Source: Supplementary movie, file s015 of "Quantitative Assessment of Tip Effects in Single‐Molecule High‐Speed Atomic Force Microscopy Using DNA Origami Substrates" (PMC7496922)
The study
The authors use triangular DNA origami carrying biotin, immobilised on mica in an excess of streptavidin, to ask whether the rapidly scanned tip of high-speed AFM affects protein-ligand binding.

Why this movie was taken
It is one of a series at different line rates and set point ratios. No cells are present. Each triangle has a single biotin at the centre of each of its three sides (trapezoids) and a biotin pair at one corner of each, so six possible streptavidin sites. Bound streptavidin appears as spots on the triangles. There is no fluorescent label; in such images brighter usually means higher, but no colour scale is printed. Samples were incubated for at least 1 h before imaging. One panel, about 1 x 1 µm; scale bar 200 nm; free amplitude 3.3 nm. The printed clock runs from 17 to 637 s, about 18 s per frame, which suggests a line rate of 30 Hz; the set point ratio is not known.

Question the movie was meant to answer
Does streptavidin occupancy of the single-biotin and paired-biotin sites change during continuous scanning under these settings, and if so, when and where?

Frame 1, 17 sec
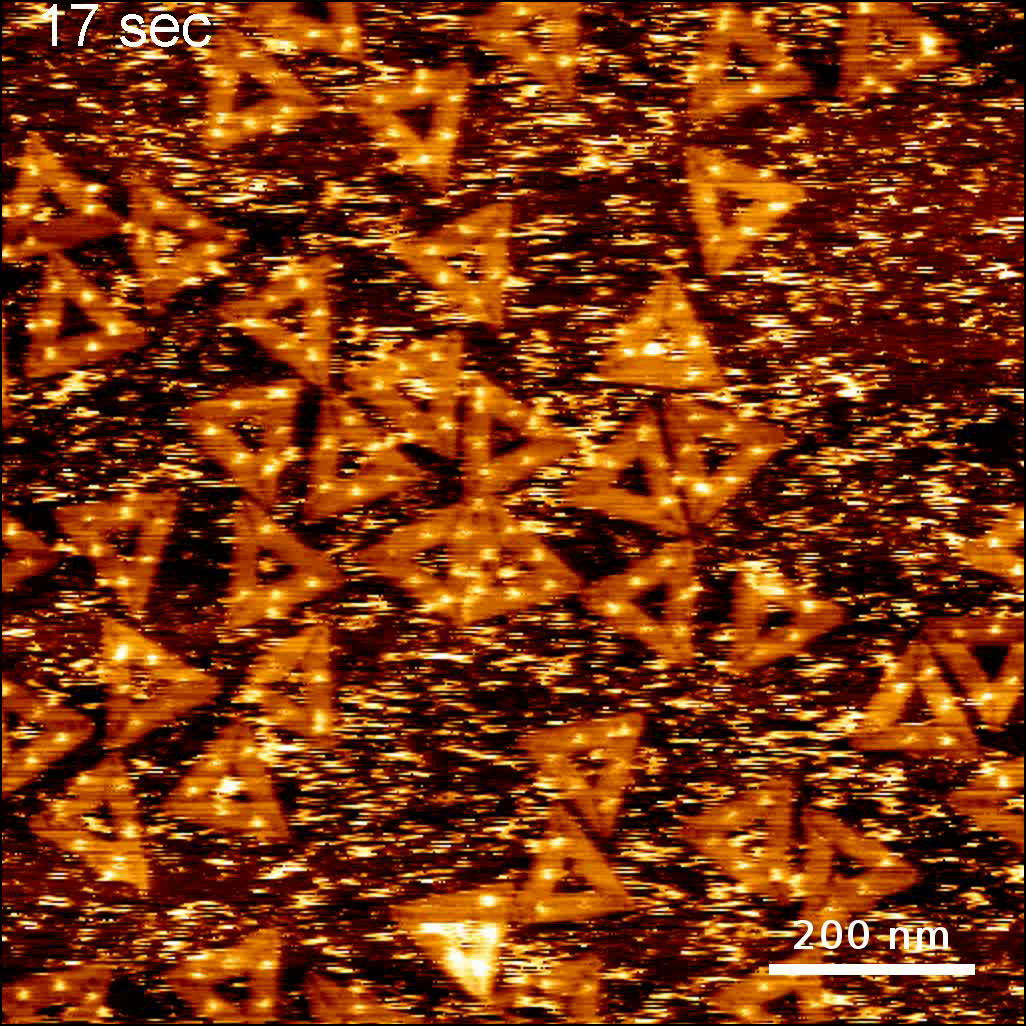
Streptavidin has already settled on most of the DNA origami triangles, as expected after at least an hour in excess protein, and the question is whether it stays under a fast tip. Each triangle is a flat sheet of DNA, probably held to the negatively charged mica by cation bridges, with one biotin at the middle of each side and a biotin pair at one corner of each. Streptavidin is a tetramer with four biotin pockets. From other work, its bond with biotin lasts hours to days unforced, so free protein should refill a lost site; a pair may hold one tetramer by two pockets, making it harder to dislodge.

Here most triangles carry several discrete raised spots along their sides and near their corners, consistent with high but incomplete occupancy. A bare site could lack a usable biotin, be awaiting protein, or have lost it to the tip; one frame cannot distinguish these. Between the triangles, short streaks along the scan lines are probably loosely adsorbed streptavidin moving or being dragged during imaging, a mobile reservoir that also obscures nearby sites. Some triangles abut or overlap in the central cluster, and one near the lower edge carries a tall mass, perhaps aggregated protein or folded DNA; sites there are less reliable to count.

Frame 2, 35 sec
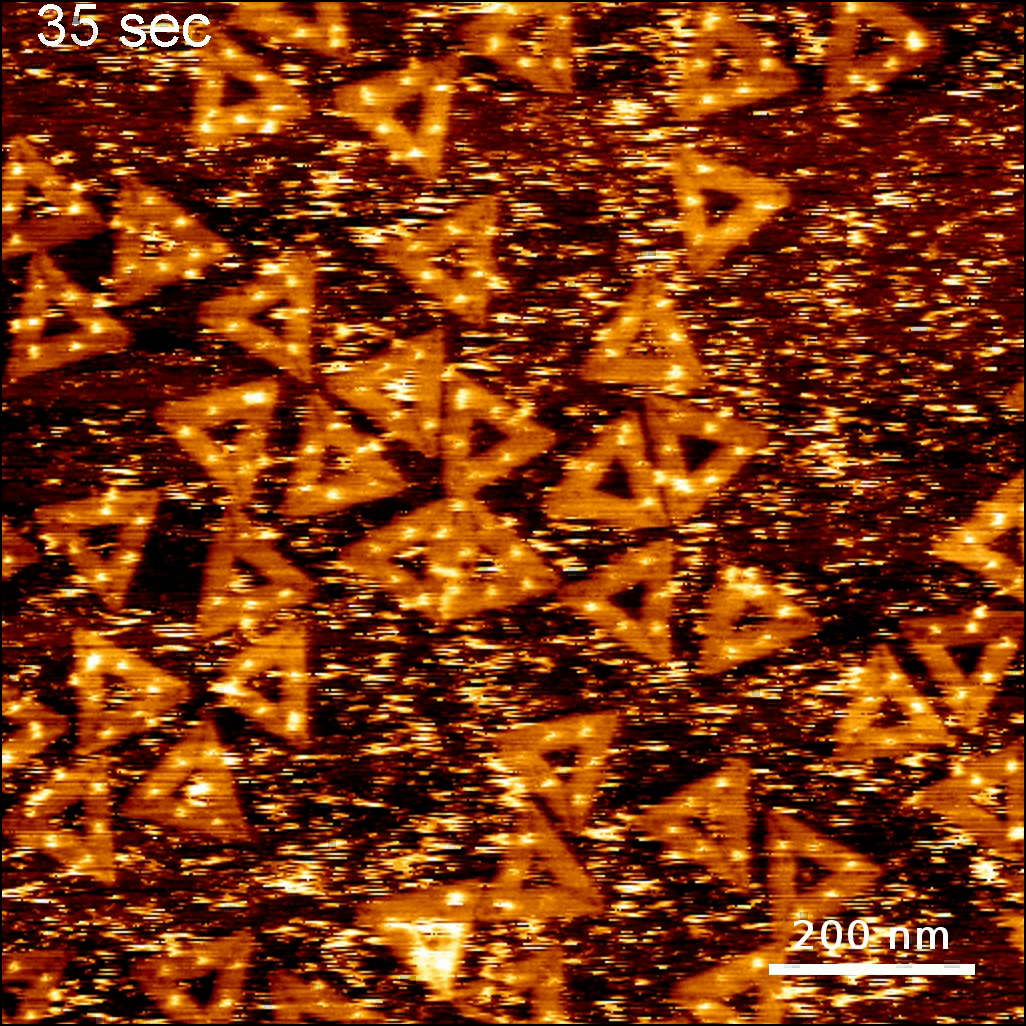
Most streptavidin stays bound through this first full rescan, with no wholesale stripping by the tip. The raised spots recur at matching places on most triangles, including the strong corner spots on two neighbouring triangles left of centre, and the tall mass near the lower edge also persists. The origami keep their arrangement and shift together by roughly 13 nm near the top of the image and 30 nm near the bottom, which fits stage drift better than triangles being pushed over the mica.

The clearest turnover is inside the triangles' central openings. Most of the tall material in the isolated triangle right of centre is gone, leaving side spots visible, while similar material now fills an opening in the central cluster. This is probably streptavidin loosely held on exposed mica, so its coming and going should not count as biotin unbinding or rebinding. Triangles on the left look crisper than before but carry about the same number of spots, so they have gained no clear binding.

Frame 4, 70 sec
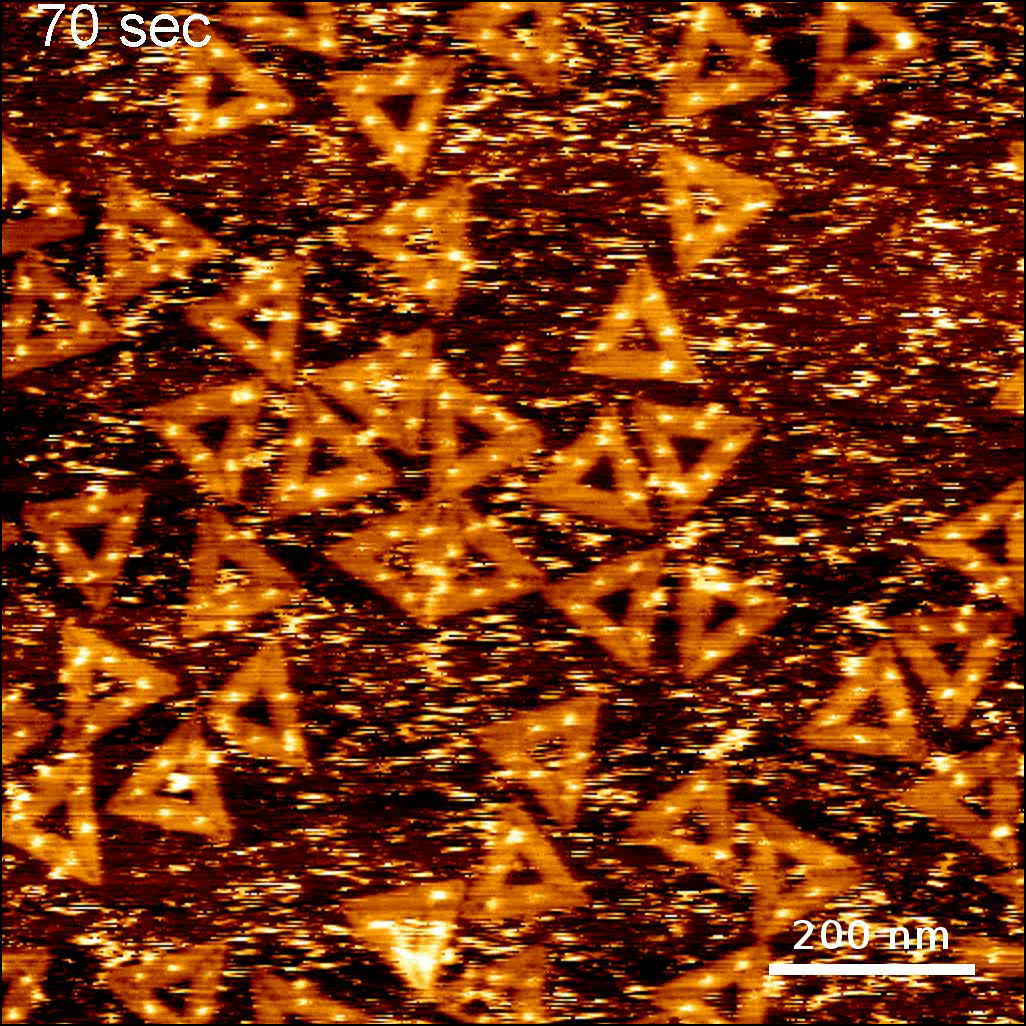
Some DNA origami now slip and rotate on the mica while keeping most of their streptavidin. Drift moves the whole field together, but it cannot explain neighbours turning differently. Left of centre, one triangle rotates and moves down relative to its neighbour; toward the right edge, the lower triangle of an adjacent pair also turns, by about 20°. In the isolated pair right of centre, the gap narrows. Earlier I attributed all displacement to drift, but here some triangles clearly move individually. Their contacts with the mica are probably weak and reversible, so tip drag or thermal motion could shift them.

Most side and corner spots remain on the triangles, including those that moved, so these DNA–mica contacts seem to yield more readily than streptavidin–biotin bonds. Material in the central openings still comes and goes, as expected for loosely held protein. The strong spot near the upper corner of the lower-centre triangle has been there since the first scan, as expected for stably bound streptavidin at a paired site. I see no general loss from single or paired sites.

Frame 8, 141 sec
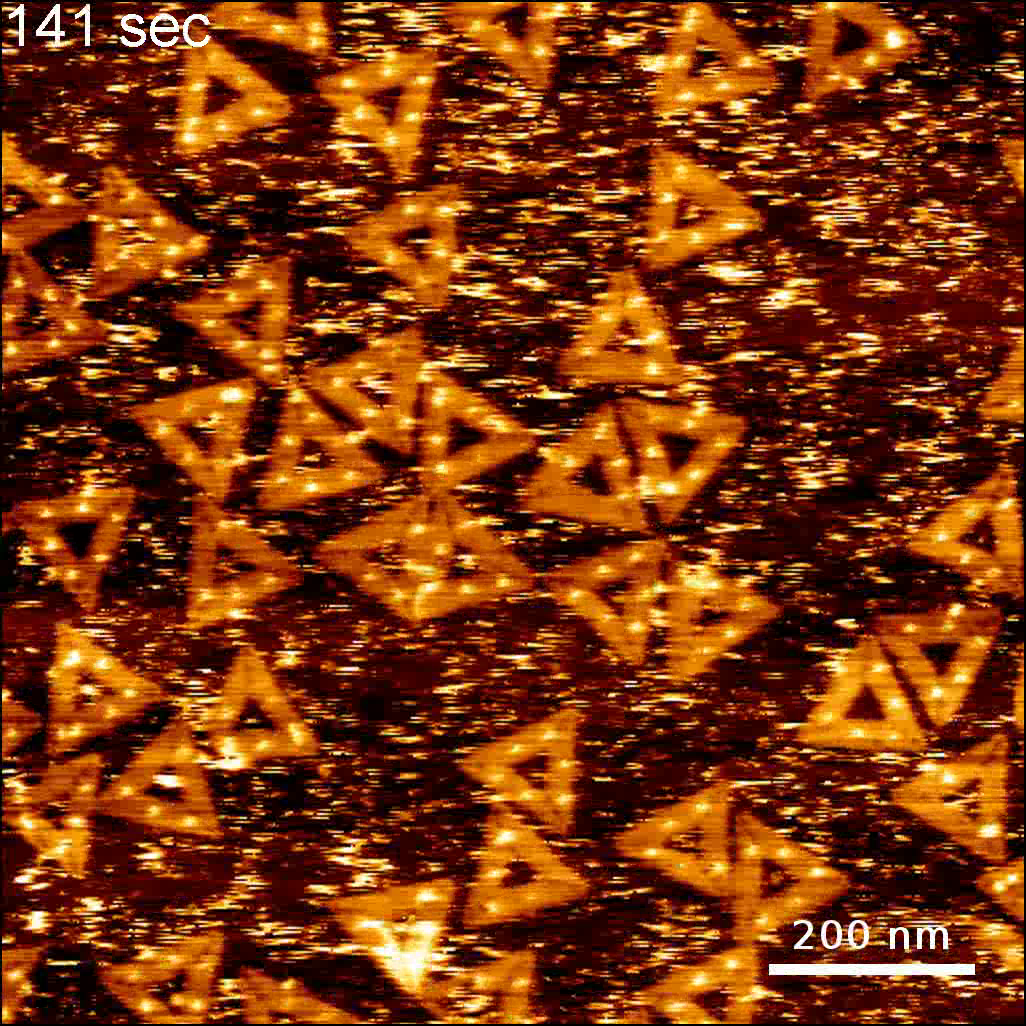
The DNA origami keep rearranging on the mica while most of their streptavidin stays bound, so the DNA–mica contacts still look like the weaker link. The triangle left of lower centre turned upright by 88 s, then tilted by about 20° in the last scan. The upper triangle of the lower-centre pair also turned mainly in that scan, by about 13°. Its lower partner came against the triangle with the tall mass, then turned by about 12° and separated again, which suggests reversible contacts; thermal motion and tip drag remain possible drivers.

The strong upper-corner spot on that lower partner recurred in every scan as the triangle shifted and turned, so it is probably bound streptavidin carried along with the DNA. Fainter side spots come and go between scans and do not establish unbinding. Near the left edge, one triangle has lost much of its outline, with tall material over its lower part; damage, folding or poor tracking could explain this, so its sites should not be counted as vacated. Neither single nor paired sites show a general loss.

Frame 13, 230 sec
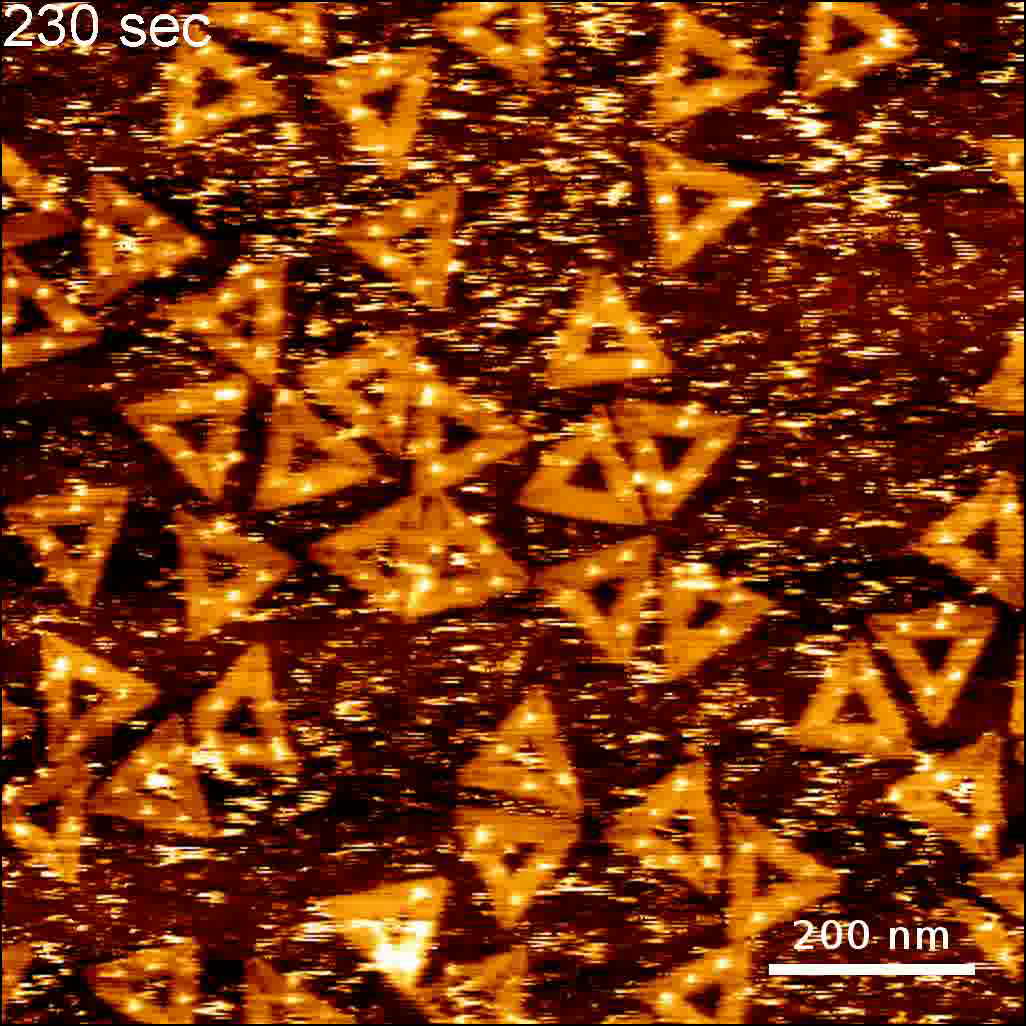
The first lasting losses of streptavidin now appear, one site at a time, on triangles that otherwise keep their protein. A down-pointing triangle near the upper left loses its right-side spot between 141 and 159 s, and the triangle just below it, above the central cluster, loses a right-side spot between 176 and 194 s. Both spots had recurred in every earlier scan, and neither returns here, while the other spots on the same triangles stay. These are single-biotin sites, so probably one tetramer has left each. Tip force is a plausible cause but nothing here reports it. The left-corner spot on the upper triangle of the lower-centre pair also stays missing from 194 s, but it was intermittent before, so that loss from a paired site is less certain.

The scaffolds keep pivoting without shedding protein wholesale. In the lower-centre pair, the upper triangle turns upright over several scans. Its partner swings by about 30° in the last scan to point downward, leaving two sides nearly parallel across a narrow gap, with its strong spot now near the upper-left corner.

The triangle left of lower centre stays tilted, then swings back to upright, so steady dragging in one direction is unlikely. The left-edge triangle I suspected was damaged again shows three sides and an opening, making poor tracking or temporary cover more likely.

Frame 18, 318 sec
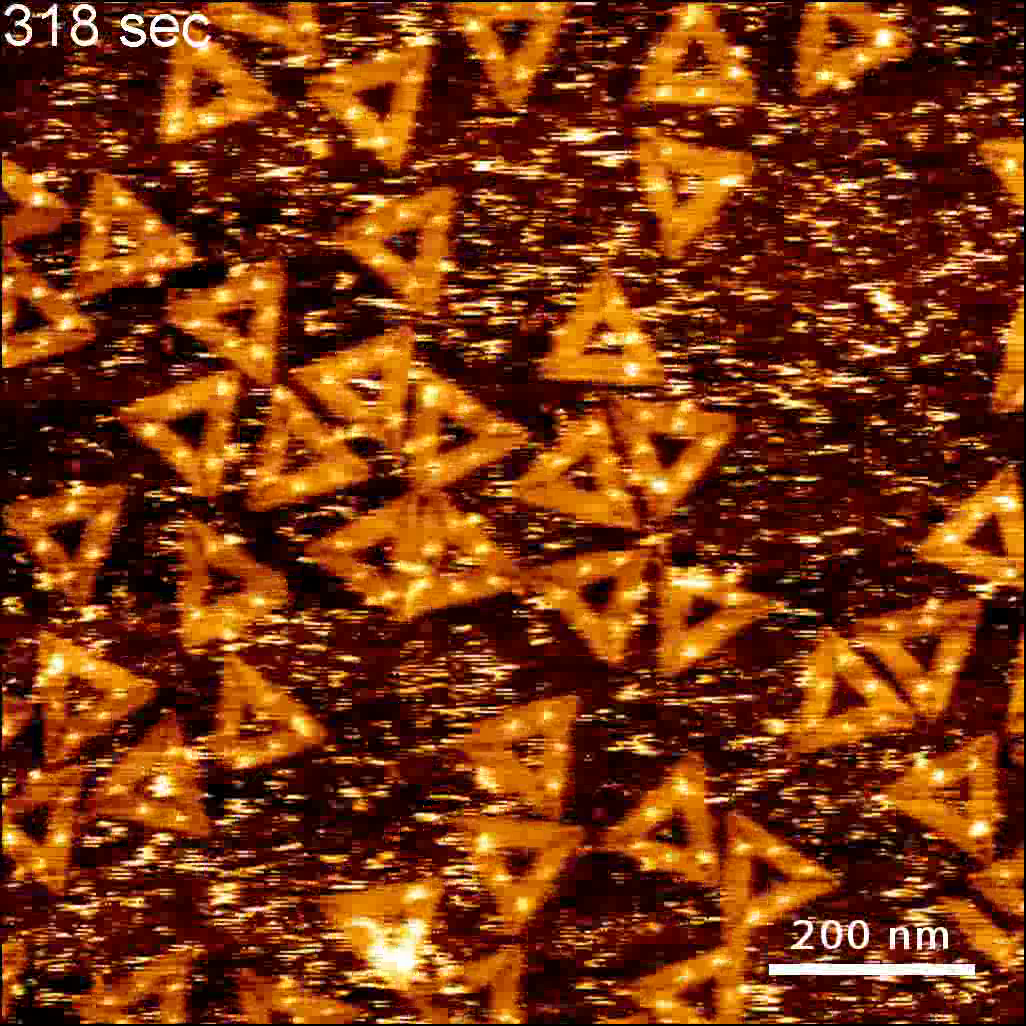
Four more single-biotin sites empty in this interval, so loss of streptavidin continues site by site while most of it stays bound. By 247 s a lower-side spot is gone from the triangle above the isolated one, and the spot facing the gap has largely gone from the upper triangle of the lower-centre pair. The upper-left triangle that lost one side spot loses a second by 265 s, and the isolated triangle's upper-left side spot fades out by 283 s. None returns by 318 s although streptavidin is in excess. Binding sites that lost only their protein should refill, so some may have lost a biotin or its DNA strand, though that is a guess. The isolated triangle's strong lower-right corner spot persists in every scan. A paired-site spot on the upper triangle of the right-hand pair also dims, but changes of that kind are too close to the background to count.

The scaffolds keep rotating in steps. The upper triangle of the lower-centre pair turns by about 24° in the first scan, the same scan in which its spot is largely lost, and then largely holds. The triangle left of lower centre stays near upright until the final scan, when it swings by about 20°; an upper-right triangle turns by a similar amount then, and the one below it by about 15–20° over the last two. Pauses and jumps fit weak contacts giving way and re-forming, with tip forces or thermal motion as possible drivers. The packed central cluster moves less, probably because its neighbours block rotation.

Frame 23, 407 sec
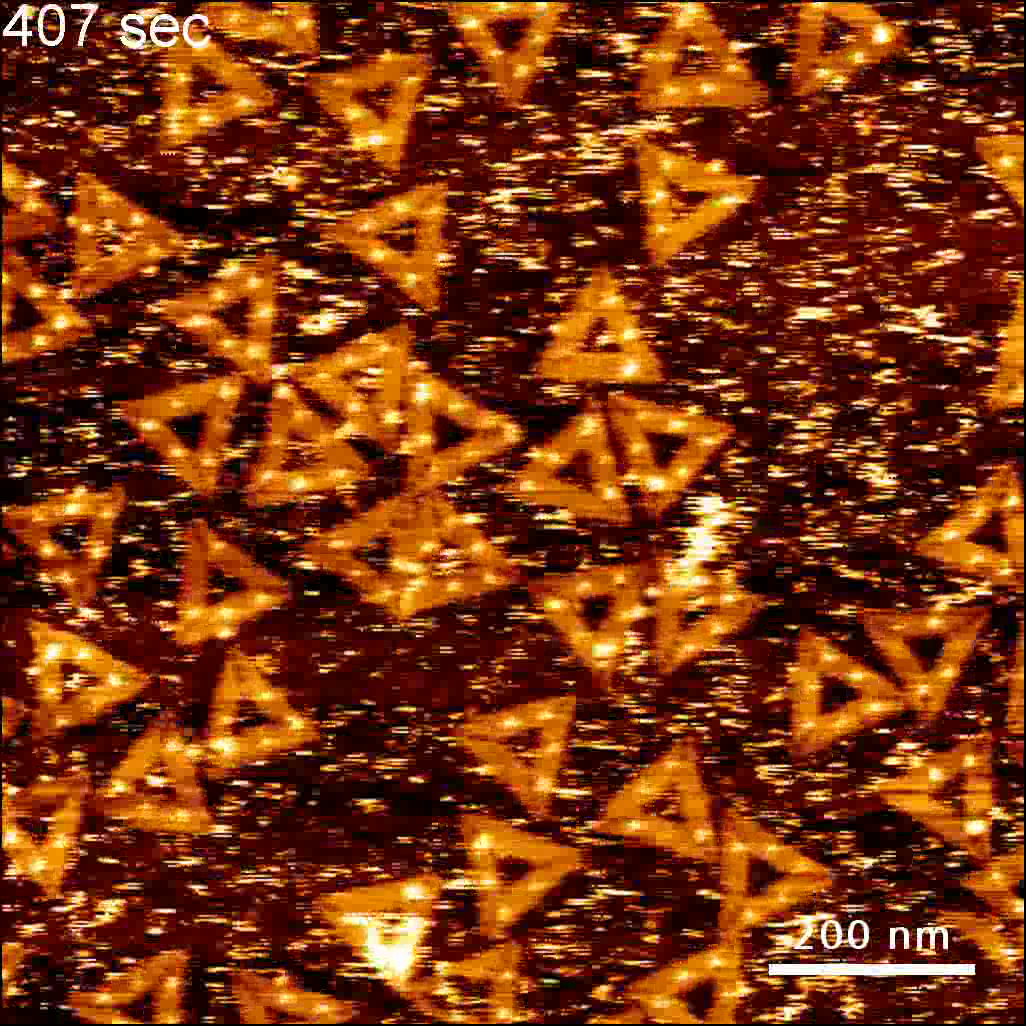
Loose protein is now gathering between the origami, while the streptavidin bound to the triangles holds. No further single-biotin site clearly empties in this interval, and those already vacated stay bare. Tall material has lain over the upper edge of the right-hand triangle in the pair below and right of centre throughout. A diffuse patch appears on the mica above it, and in the last scan a tall, continuous mass runs from there to the triangle. This is probably loosely adsorbed streptavidin or debris that has aggregated or been collected by the tip, so sites beneath it cannot be scored. The neighbouring triangle shows a stronger spot at its lower corner, but only in that scan.

Elsewhere, the tall material in the opening of a lower-left triangle thins in the last scan while spots on its sides remain, supporting separate loose and biotin-bound pools. The upper-right triangle turns back by 354 s, holds, and swings about 10° the other way in the last scan. The lower triangle of the lower-centre pair also moves only in the last, turning about 17° with its spots.

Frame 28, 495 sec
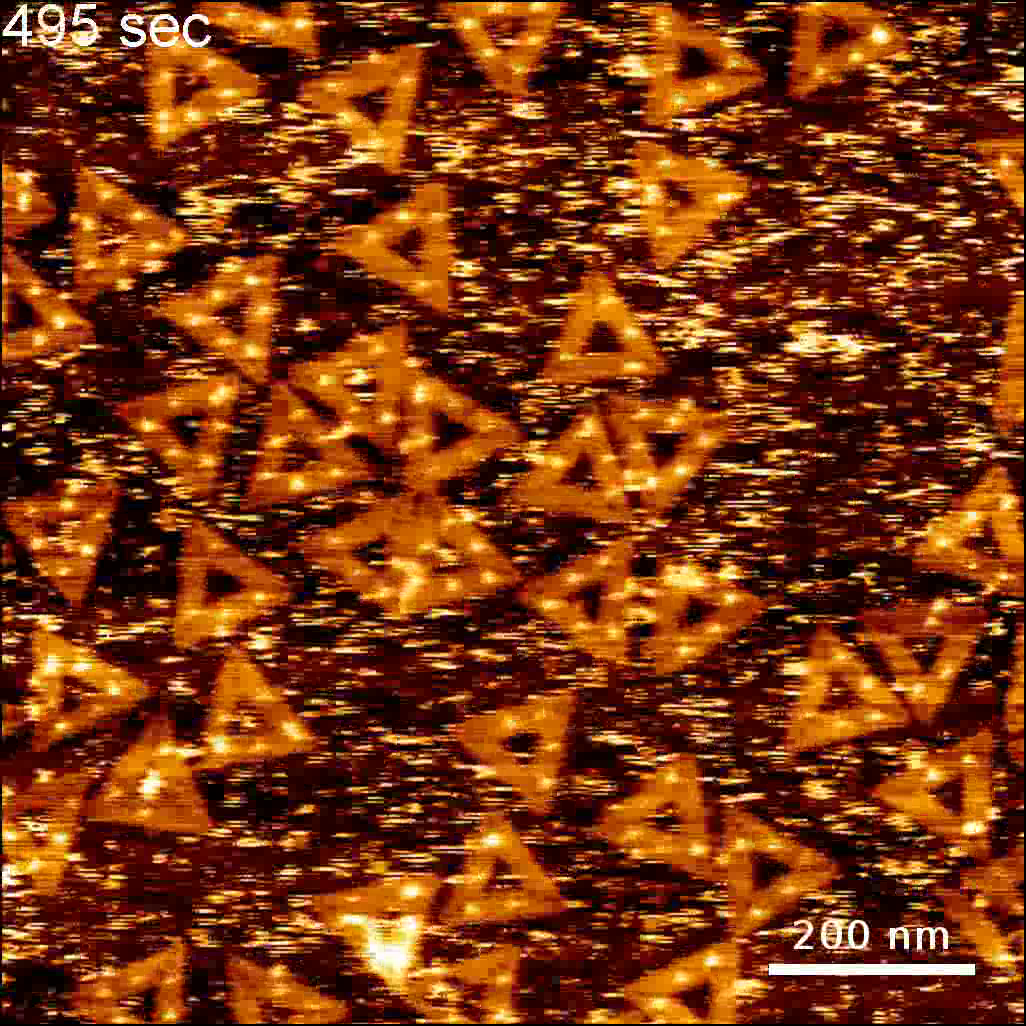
Loose protein is proving short-lived at any one place, while most streptavidin stays on the origami and no further single-biotin site clearly empties. The tall mass in the gap above the right-hand triangle of the pair below and right of centre is gone by the next scan, although patchy material keeps covering that triangle's upper edge. The neighbour's strong lower-corner spot does not persist either, so it was probably passing protein rather than new binding.

The scaffolds still turn independently. That neighbour turns by about 15° to point left by 460 s, then holds. The lower triangle of the lower-centre pair turns from pointing right to near upright, about 35° in all, by 477 s and also holds. Further right, the left triangle of the lower pair swings by more than 20° to point left by 442 s, then swings back by 495 s, so its contacts with the mica also re-form reversibly. In the right-hand pair, the lower-left triangle pivots mainly in the last scan.

Its lower neighbour keeps a strong corner spot throughout, as expected for stable binding. Fainter spots still flicker. The sites that emptied earlier stay bare, and I see no refilling from solution.

